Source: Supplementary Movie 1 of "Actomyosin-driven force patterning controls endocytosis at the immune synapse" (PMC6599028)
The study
The authors place primary naive B cells, freshly purified from mouse spleen, on soft polyacrylamide gels and use traction force microscopy to ask what forces the cells exert where they touch an antigen-coated surface. The B cells carry a receptor specific for hen egg lysozyme (HEL).

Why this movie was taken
It belongs to the basic description of cells on antigen-coated gel (about 500 Pa); gels coated with bovine serum albumin are the control. From its place in the text this should be the HEL-coated gel, with no drug mentioned; the frames carry no label saying so. Single panel, spinning disk confocal, focused on the bead plane. The bright spots are 0.2 µm far-red fluorescent beads embedded near the gel surface as position markers; the cell itself is not visibly labelled. The white line is most likely the cell outline (not explained in the caption). The clock reads 00:01 to 03:21, apparently min:s, which fits about 5 s per frame. Scale bar 2 µm.

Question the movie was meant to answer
Do the beads under and around the cell move over time and, if so, where, in what direction and with what timing?

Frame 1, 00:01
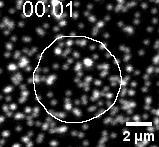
A naive mouse B cell is sitting on a soft gel that probably carries HEL, the antigen its receptor recognises. In B cells generally, antigen binding gathers receptors into microclusters and triggers signalling through Src-family kinases and Syk. Actin polymerisation then spreads the membrane, while actin flow and myosin II motors draw receptor-antigen clusters toward the centre of the synapse. Because this antigen is fixed to an elastic gel of about 500 Pa, any pull on it should strain the gel and carry the embedded beads along. The experiment therefore asks whether the cell pulls, where, and whether steadily or in bursts. Receptors, actin and myosin are all unlabelled, so bead motion can report force but cannot by itself identify the motor.

If the white line is the cell edge, the cell covers a roundish area nearly 7 µm across, about the width of a small lymphocyte or slightly more, so it has probably made broad contact without spreading far. Beads lie under the cell as well as around it, giving readouts at its centre, at its edge and in the gel beyond. The bead-poor patch left of the cell's centre may simply be uneven seeding. One frame without a relaxed reference cannot show whether the gel is already strained; later frames can show only changes from this state.

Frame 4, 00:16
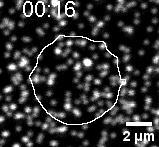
The B cell is now pulling on its substrate, and the pull is local. Over 15 s a bead just above and to the left of the contact centre slides inward by roughly 0.2–0.3 µm, closing about half of the gap to its neighbour. It advances in each frame, so this is a sustained pull of about 15–20 nm/s rather than flicker. The adjacent bead pair also turns slightly, while most other beads under the cell move less and not all toward the centre. Beads outside the cell hold still, which rules out stage drift.

The cell probably grips antigen through its receptors and drags it by actin flow or myosin II, concentrating force at one or a few sites rather than contracting evenly. The cell outline turns angular and bulges on the left by about 0.3 µm, possibly reflecting small protrusions. The tab on the right edge encloses a bright, nearly stationary bead and may be a tracing error.

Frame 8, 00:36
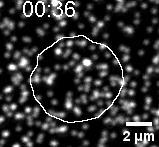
The B cell lets go of its first local pull and only later begins a broader one. By 00:26 the bead above and left of centre has slid back toward the edge, reopening most of its gap to its neighbour, while the rest of the gel under the cell stays near its starting position. That site was probably a short-lived grip: a few antigen-bound receptors tugged by actin flow or myosin II that then slipped or were unloaded. Beads then stay close to rest until 00:31.

In the last 5 s beads below centre rise by about 0.1 µm, while those to the left and right start inward by only about 0.05 µm and those above by less. Beads outside the cell stay put. This suggests several grip points starting to load together, strongest at first below centre.

The right edge creeps outward by about 0.1–0.2 µm without clear strain beneath it, while the lower edge draws in by about 0.2 µm. The tab on that edge persists and broadens before merging into it, but another recording of this cell shows no such tab in its fluorescent margin, so it is probably a tracing error.

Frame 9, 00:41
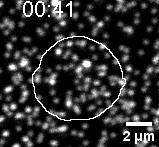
The B cell's pulling now spreads across most of the contact and becomes coordinated. In 5 s, beads left and lower left of centre move inward by about 0.2 µm, roughly 40 nm/s and faster than the first pull. Beads above centre come down and those below rise by 0.1–0.2 µm. The previously quiet right half joins in, with several beads moving left by about 0.1 µm. The motions converge on the bead-poor patch near the centre, while beads close to the upper edge and most of those outside barely move, so strain is greatest inside the contact.

Such synchrony suggests that grip points are now mechanically linked, probably through a contractile actomyosin network, although elastic gel between them would also transmit some motion. The upper-left and lower edges retract by 0.1–0.3 µm, consistent with contraction. The right-hand tab returns around the same nearly stationary bright bead and is again probably a tracing error.

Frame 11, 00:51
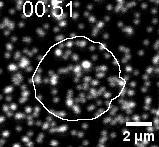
The B cell extends its inward pull, but the movement is already slowing. Most of the new strain comes in the first 5 s: beads right of centre shift left by about 0.15 µm, and those left and lower left move inward by about 0.1 µm. They then hold position rather than recoil, so the cell is sustaining tension on most of the gel, although the brightest bead, above centre, already slips back by a little under 0.1 µm. Beads at the upper left of the contact are the exception, continuing right and down to total roughly 0.2–0.35 µm. Beads near the upper edge and outside the cell stay nearly still.

This fits a pulse of contraction settling toward a force balance, in which the stretched gel resists actomyosin or actin flow, while one site goes on pulling. Slower motor activity alone could look the same.

In the last 5 s the edge draws in by about 0.3 µm at the lower right, less above the tab, with little bead motion beneath. There the membrane probably withdraws with weak grip on the gel. The contact as a whole has shrunk by about 8% since 00:31, so the cell narrows as it pulls. The tab remains a probable tracing error.

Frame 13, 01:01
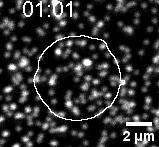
The B cell is now letting go of part of its load: the gel beneath it relaxes outward after the coordinated pull. Beads left and lower left of centre drift back toward the edge by about 0.1–0.25 µm, those on the right move right and up by up to about 0.2 µm, and the brightest bead, above centre, rises by about 0.2 µm. Beads below centre sink by about 0.1 µm, so the central bead-poor patch widens. Beads outside barely move. The tension I described as sustained was therefore a brief hold.

Release runs through both 5 s steps at about 10–25 nm/s, slower than the fastest pull. A freed elastic gel should snap back almost at once, so the cell probably unloads gradually, through weakening actomyosin force or staggered loss of receptor–antigen bonds. The left edge retracts by up to about 0.25 µm as nearby beads move outward, so edge position and traction are uncoupled there. The right-hand tab shrinks onto its bright bead, favouring a tracing error.

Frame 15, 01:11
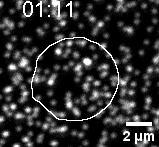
The B cell is still unloading the gel, more slowly than before and not at the same time everywhere. Beads left and lower left of centre creep outward by another 0.1–0.15 µm, those right of centre move right and down by a similar amount, and the central bead-poor patch keeps widening. The brightest bead rises by less than 0.1 µm and then stops, while others keep moving in the second 5 s. Beads outside stay put. This gradual, staggered relaxation again favours fading actomyosin force or bonds failing at different times over one abrupt detachment. Without a force-free reference, I cannot say whether any tension remains.

The outline shifts instead of shrinking: the upper-right and right edges withdraw by about 0.15–0.3 µm as the lower left bulges out by up to 0.5 µm. Reduced contractility could let membrane advance there, though that is a guess. The right-hand tab vanishes while its bead stays in place outside the cell, so it was most likely a tracing error.

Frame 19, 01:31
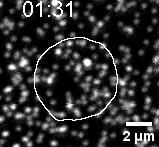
The B cell is in a lull between pulls: most of the gel under it is nearly still, and what motion remains is small and uncoordinated. The bead pair left of centre keeps creeping outward and up by about 0.15 µm, mostly before 01:26, a tail of the earlier unloading. Beads lower left and below centre shift outward by less than 0.1 µm.

In the last 5 s, two beads flanking the upper part of the bead-poor patch move toward each other by up to about 0.1 µm and the brightest bead dips slightly. This could be the cell beginning to reload antigen-bound receptors locally, but one small step is close to the measurement noise. The quiet suggests that contraction comes in pulses, though one cycle cannot show a rhythm.

The lower-left bulge persists to 01:16, then withdraws by about 0.3 µm by 01:26, so that advance was transient. The lower right also retracts while the upper right extends slightly, without matching bead motion, so the edge again remodels largely independently of traction.

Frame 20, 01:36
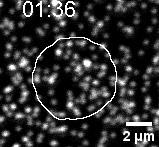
The B cell has started a second coordinated pull, and this one engages most of the contact within a single 5 s step. Beads left and lower left of centre move right by about 0.1–0.2 µm, those right of centre move left by up to about 0.1 µm, beads below rise by about 0.1 µm and several above come down by 0.05–0.1 µm, all toward the bead-poor patch. Beads outside stay put, and drift could not produce convergence from opposite sides. The slight approach at 01:31 was therefore probably the start of this pull.

Comparable convergence appeared at 00:41, so the cell contracts in repeated pulses, though two pulls about 55 s apart do not prove a regular period. Recruitment is no faster this time: in the first pulse, too, the contact went from slack to general convergence within about 10 s. Both pulses point toward nearly the same place, so an actomyosin network may re-tension receptor–antigen grips around a fixed centre, which is a guess.

The drawn left edge advances by about 0.1 µm while beads beneath it move inward, but the fluorescent margin in another recording of this cell shows no advance there, so this step says little about how edge and traction relate.

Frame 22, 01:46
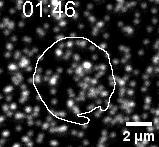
The B cell keeps hauling the gel inward, so its second pull builds over at least two more steps. Over 10 s, beads left of centre and upper left move right and down by about 0.15–0.35 µm, the brightest bead descends by about 0.15 µm, beads below rise by 0.1–0.2 µm, and those right of centre move left by about 0.1–0.15 µm. Outside beads barely move. The lower beads make most of their move by 01:41 and then hold, while upper-left and right-hand beads continue. Part of the contact may thus be nearing force balance while grips elsewhere still load, as staggered actomyosin tension on receptor-bound antigen would probably do. No general release is visible yet.

The right edge retracts by up to about 0.3 µm. At 01:46 the lower-right outline suddenly folds into a notch beside a finger about 0.9 µm long. In another recording of this cell, a dim, blurred lobe bulges there at the same moment, and the line cuts across it. The notch therefore probably marks membrane that has lost close contact with the gel or bulged above it during contraction, while the thin finger is likely a tracing artefact.

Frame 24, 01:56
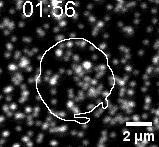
The B cell has nearly stopped adding strain and is mostly holding its second pull, which peaks at about 01:51, with no general release over these 10 s. The brightest bead and the bright pair left of centre stay within measurement noise, as do most beads at the upper left and right of centre. Because the gel is elastic, beads held inward need sustained force, probably from actomyosin still loaded on antigen-bound receptors. Two sites differ: one bead left of centre moves right and down by about 0.1–0.15 µm, mainly by 01:51, while one near the lower-right edge shifts outward by a similar amount, perhaps a local loss of grip.

The contact shrinks while the pull is held: the left and upper-left edges retract by about 0.2 µm, the right by about 0.1 µm and the lower right by up to 0.3 µm, leaving the outlined area about 20% smaller than at the start. This fits a whole-cell contraction. The lower-right notch deepens, but a dim cell lobe still bulges there in another recording of this cell, so the line probably separates closely attached membrane from a lifted or bulging part. The drawn slit is finer than optical resolution, and its exact shape is unreliable.

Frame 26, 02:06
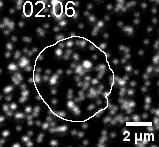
The B cell is beginning to unload its second pull, weakly and unevenly. One bead at lower centre and another right of centre shift outward by about 0.1 µm, mainly by 02:01. In the next 5 s a bead left of centre slips back toward the left edge by a similar amount. The brightest bead rises by only about 0.05 µm, and the bright pair and lower-left beads barely move. Since outside beads stay put and most of the inward displacement remains, the cell is still holding much of its load; probably a few receptor–antigen grips slip, or actomyosin force declines slightly. The first release was broader and faster.

Meanwhile the drawn left and upper-left edges advance by about 0.3–0.4 µm over both steps, passing over beads that do not move. In another recording of this cell the fluorescent margin advances by only about 0.1–0.2 µm at the upper left and hardly at all on the left, so real spreading there is slight. The lower-right slit and finger vanish by 02:01, leaving a shallow notch, because the line now takes in most of the dim lobe, which is still present in that recording; the cell has probably not reattached there within 5 s.

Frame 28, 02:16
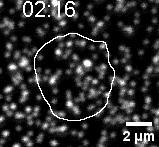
The B cell keeps releasing its second pull, still gently and unevenly. Beads at lower centre shift outward by about 0.1 µm, and the brightest bead rises by a similar amount, mostly in the last 5 s. The bright pair left of centre slips back by less than 0.1 µm, while a bead just below it creeps inward by about 0.1 µm. Many others stay within noise, as do the beads outside. This mixture favours grips slipping or loading independently over a cell-wide drop in actomyosin force, though a modest decline could also contribute.

The drawn border shifts upward without matching strain: the left edge retracts by about 0.2 µm while the top advances by about 0.2 µm, and the lower-right notch fills by 02:16. Another recording of this cell agrees about the top, but there the fluorescent margin draws in by about 0.2–0.3 µm at the bottom and lower right as the dim lobe fades, and it does not follow the upper-left line outward. The contact is thus probably still compact although the outline widens. The upper-right jut around a stationary bright bead is absent there as well, so it is probably a tracing error.

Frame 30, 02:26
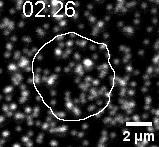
The B cell's second release has become general, with beads around the contact moving away from the bead-poor patch, which widens. The bright pair left of centre moves outward by about 0.1 µm, mostly by 02:21. The bead just below it, which had crept inward, reverses by about 0.2 µm, mainly in the last 5 s. Two beads above the patch rise by about 0.2 µm, lower beads sink by up to 0.1 µm, and those on the right shift outward by about 0.1 µm. Most outside beads barely move.

This breadth makes a cell-wide decline in actomyosin force more plausible than my last note allowed, although the uneven timing suggests that receptor–antigen grips also fail separately. A second pull–release cycle supports pulsatile contraction, but not a fixed period.

The left edge advances by up to about 0.3 µm as the gel relaxes, perhaps helped by lower contractility. The upper-right tab vanishes at 02:21 and returns around the same stationary bead, favouring a tracing error.

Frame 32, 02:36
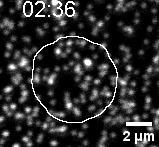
The B cell is finishing its second release and re-spreading as strain in the gel fades. The bead below the bright pair left of centre drifts outward by about 0.2 µm over both 5 s steps. Beads flanking the bead-poor patch move away from it by only about 0.1 µm on the left, above and right. The brightest bead, the lower bright beads and most beads outside stay within noise. This resembles the slow tail of the first release at 01:11, which fits actomyosin force declining while the last receptor–antigen grips let go separately. Some tension may remain.

The right and lower-right edges advance by up to about 0.5 µm, mostly by 02:31, and the lower left follows by about 0.3 µm. Another recording of this cell shows its fluorescent footprint widening by about a fifth over the same 10 s, so this is real re-expansion. Beads beneath these edges show no inward pull, so low contractility probably lets the membrane spread again with little grip. The drawn top retracts by about 0.2–0.3 µm, but the fluorescent margin does not, so that part is probably tracing. The upper-right tab smooths away while its bead stays put, again favouring a tracing error.

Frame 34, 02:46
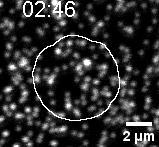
The B cell is in a second lull: its release has nearly run out, and no third coordinated pull has begun. A bead at the upper right of the bead-poor patch moves another 0.1–0.15 µm outward over both steps, and a few lower beads sink by about 0.1 µm. The bright pair, the brightest bead and most others stay within noise, as do beads outside. Actomyosin force on receptor-bound antigen is probably low and steady, with the last grips loosening singly, though near-still beads could also mean a constant residual load.

Coordinated pulls began at 00:41 and about 01:36. A strict 55 s rhythm would predict another near 02:31, but the gel was still relaxing then, so the pulses look irregular.

The outline shifts sideways: the upper-right edge advances by about 0.2–0.3 µm, mostly by 02:41, and the right edge by about 0.2 µm in the last 5 s, while the left and bottom withdraw slightly. Beads do not follow, so this remodelling again exerts little detectable traction.

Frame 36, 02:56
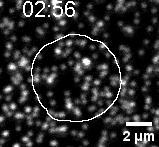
The B cell remains in its lull with no third pull, but the gel at one site is still unloading, so the second release has a longer tail than I suggested at 02:46. A row of beads at the upper left of the bead-poor patch moves about 0.1–0.15 µm toward the left edge, partly in each 5 s step. Beads right of the patch drift outward by less than 0.1 µm, and the brightest bead, the bright pair and outside beads stay near noise. This slow, local motion probably reflects remaining receptor–antigen grips slipping or losing actomyosin load.

The contact meanwhile broadens slightly: the lower right advances by about 0.2–0.3 µm, starting by 02:51, and the left and lower left by about 0.2–0.3 µm in the last step. No beads beneath are drawn inward, so actin-driven membrane may be spreading with little grip under low contractility. Frame-to-frame tracing variation could account for some of this.

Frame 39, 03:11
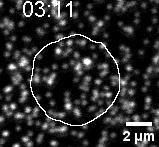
The B cell still shows no third coordinated pull: the gel under it shifts in small, local steps that do not converge on the bead-poor patch. A bead at lower left moves outward by about 0.1 µm, mainly by 03:01, and one right of centre moves outward by a similar amount, consistent with the last of the second release. Along the upper rim, two beads slide right by about 0.15 µm over the interval while a neighbour moves up by about 0.1 µm. That partly undoes the leftward drift I read as unloading at 02:56, so a few receptor–antigen grips may still be trading load there. The bright pair, the brightest bead and outside beads stay near noise.

The lower edge advances by about 0.3 µm, after 03:01, without moving nearby beads. The left edge bulges by about 0.2 µm at 03:06, then partly withdraws. Actin-driven protrusion with little grip remains a reasonable guess, as does tracing variation.

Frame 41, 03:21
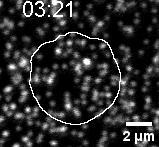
The B cell ends the recording in its lull, with no third coordinated pull. The brightest bead, the bright pair left of centre and outside beads stay within noise. At the upper left of the bead-poor patch, two beads draw together by about 0.1 µm, while beads right of it shift outward by no more than that. A few receptor–antigen grips may still trade load, but there is no convergence.

Two pull–release cycles followed by this longer quiet period support irregular contraction pulses, probably driven by actomyosin, although neither motor nor receptor is visible. Because the beads have come back to where they were at 00:01, the cell has unloaded to its starting state, but quiet beads cannot exclude tension already present then.

The outline broadens by about 0.2–0.4 µm at the upper right, mostly by 03:16, and by about 0.2–0.3 µm at the upper left and lower sides. A left-edge bulge is brief. Beads beneath these edges do not follow, so the cell may be spreading by actin protrusion with little grip. The upper-right advance surrounds the same stationary bead as before, and the fluorescent margin in another recording of this cell does not extend there at 03:16, so that part is probably a tracing error.

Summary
A naive B cell on a soft gel, probably carrying its antigen HEL, grips the gel and pulls it inward in pulses. The likely machinery is antigen-bound receptors coupled to actin flow and myosin II, but neither is labelled here, so bead motion reports force and not its source. A local tug left of centre (00:06–00:16) is let go by 00:26. The first coordinated pull then rises from 00:36 to 00:46 toward a point near the contact centre, holds briefly, and unloads gradually by about 01:16. After a lull, a second pull starts near 01:31, recruits most of the contact by 01:36, peaks near 01:51 and largely holds to 01:56. Unloading is weak at first, becomes general by 02:26 and tails off by about 02:56. No third coordinated pull follows before 03:21, when most beads lie close to their 00:01 positions, so the gel strain is largely reversible. The contact shrinks in steps with the pulls, from about 38 µm² at 00:31 to 29 µm² at 01:56, and re-expands to about 39 µm² as the second pull fades.

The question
Yes, the beads move. Those under the cell move toward a point near the contact centre and back again, typically by 0.1–0.35 µm; averaged over the inner contact, inward displacement peaks at about 0.22 µm at 00:46 and 0.26 µm at 01:51. Outward motion dominates at 00:56–01:11 and 02:21–02:36. Comparing 00:01, 01:51 and 03:21 shows this best. Displacement fades quickly beyond the contact, and the upper rim barely moves; the bright bead at the right edge is not strictly stationary, lying about 0.1 µm inward at 01:46. The movie answers where, in what direction and when clearly, but rhythm only partly, because two unequal cycles set no period. Alone it cannot show antigen dependence, the motor or absolute force. Companion movies of the study show much weaker stress on BSA gels and almost none from cells lacking myosin II, which supports both as requirements.

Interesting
First, the cell as a whole narrows when it pulls, yet edge and bead motion often disagree locally. A companion recording of this same cell, with an unnamed fluorescent label, confirms the shrinkage and the later re-spreading. It also shows that the outline's small tabs are probably tracing errors, whereas the lower-right notch at 01:46–01:56 coincides with a dim, bulging lobe. Membrane there may have lifted off during contraction, which is a guess; imaging membrane height with antigen and beads would test it.

Second, the gel relaxes over tens of seconds and unevenly. Polyacrylamide is usually treated as purely elastic (PMC7334032), although soft gels can show relaxation times of seconds in indentation tests (PMC7923444), so release over tens of seconds probably reflects the cell unloading. Whether motor force fades or bonds fail separately is open. Tracking myosin II and antigen clusters during release would separate these, with a cell-free reference to measure residual tension.

Third, the two pulses differ in shape: the second builds more slowly, over about 25 s against 15 s, reaches slightly further, and takes about 35 s rather than 10–15 s to lose half its displacement. Grips may strengthen or accumulate between pulses, but confidence is low with one cell and two pulls. Longer recordings of many cells, with calcium and myosin reporters, could show whether pulses routinely lengthen and what precedes each one.

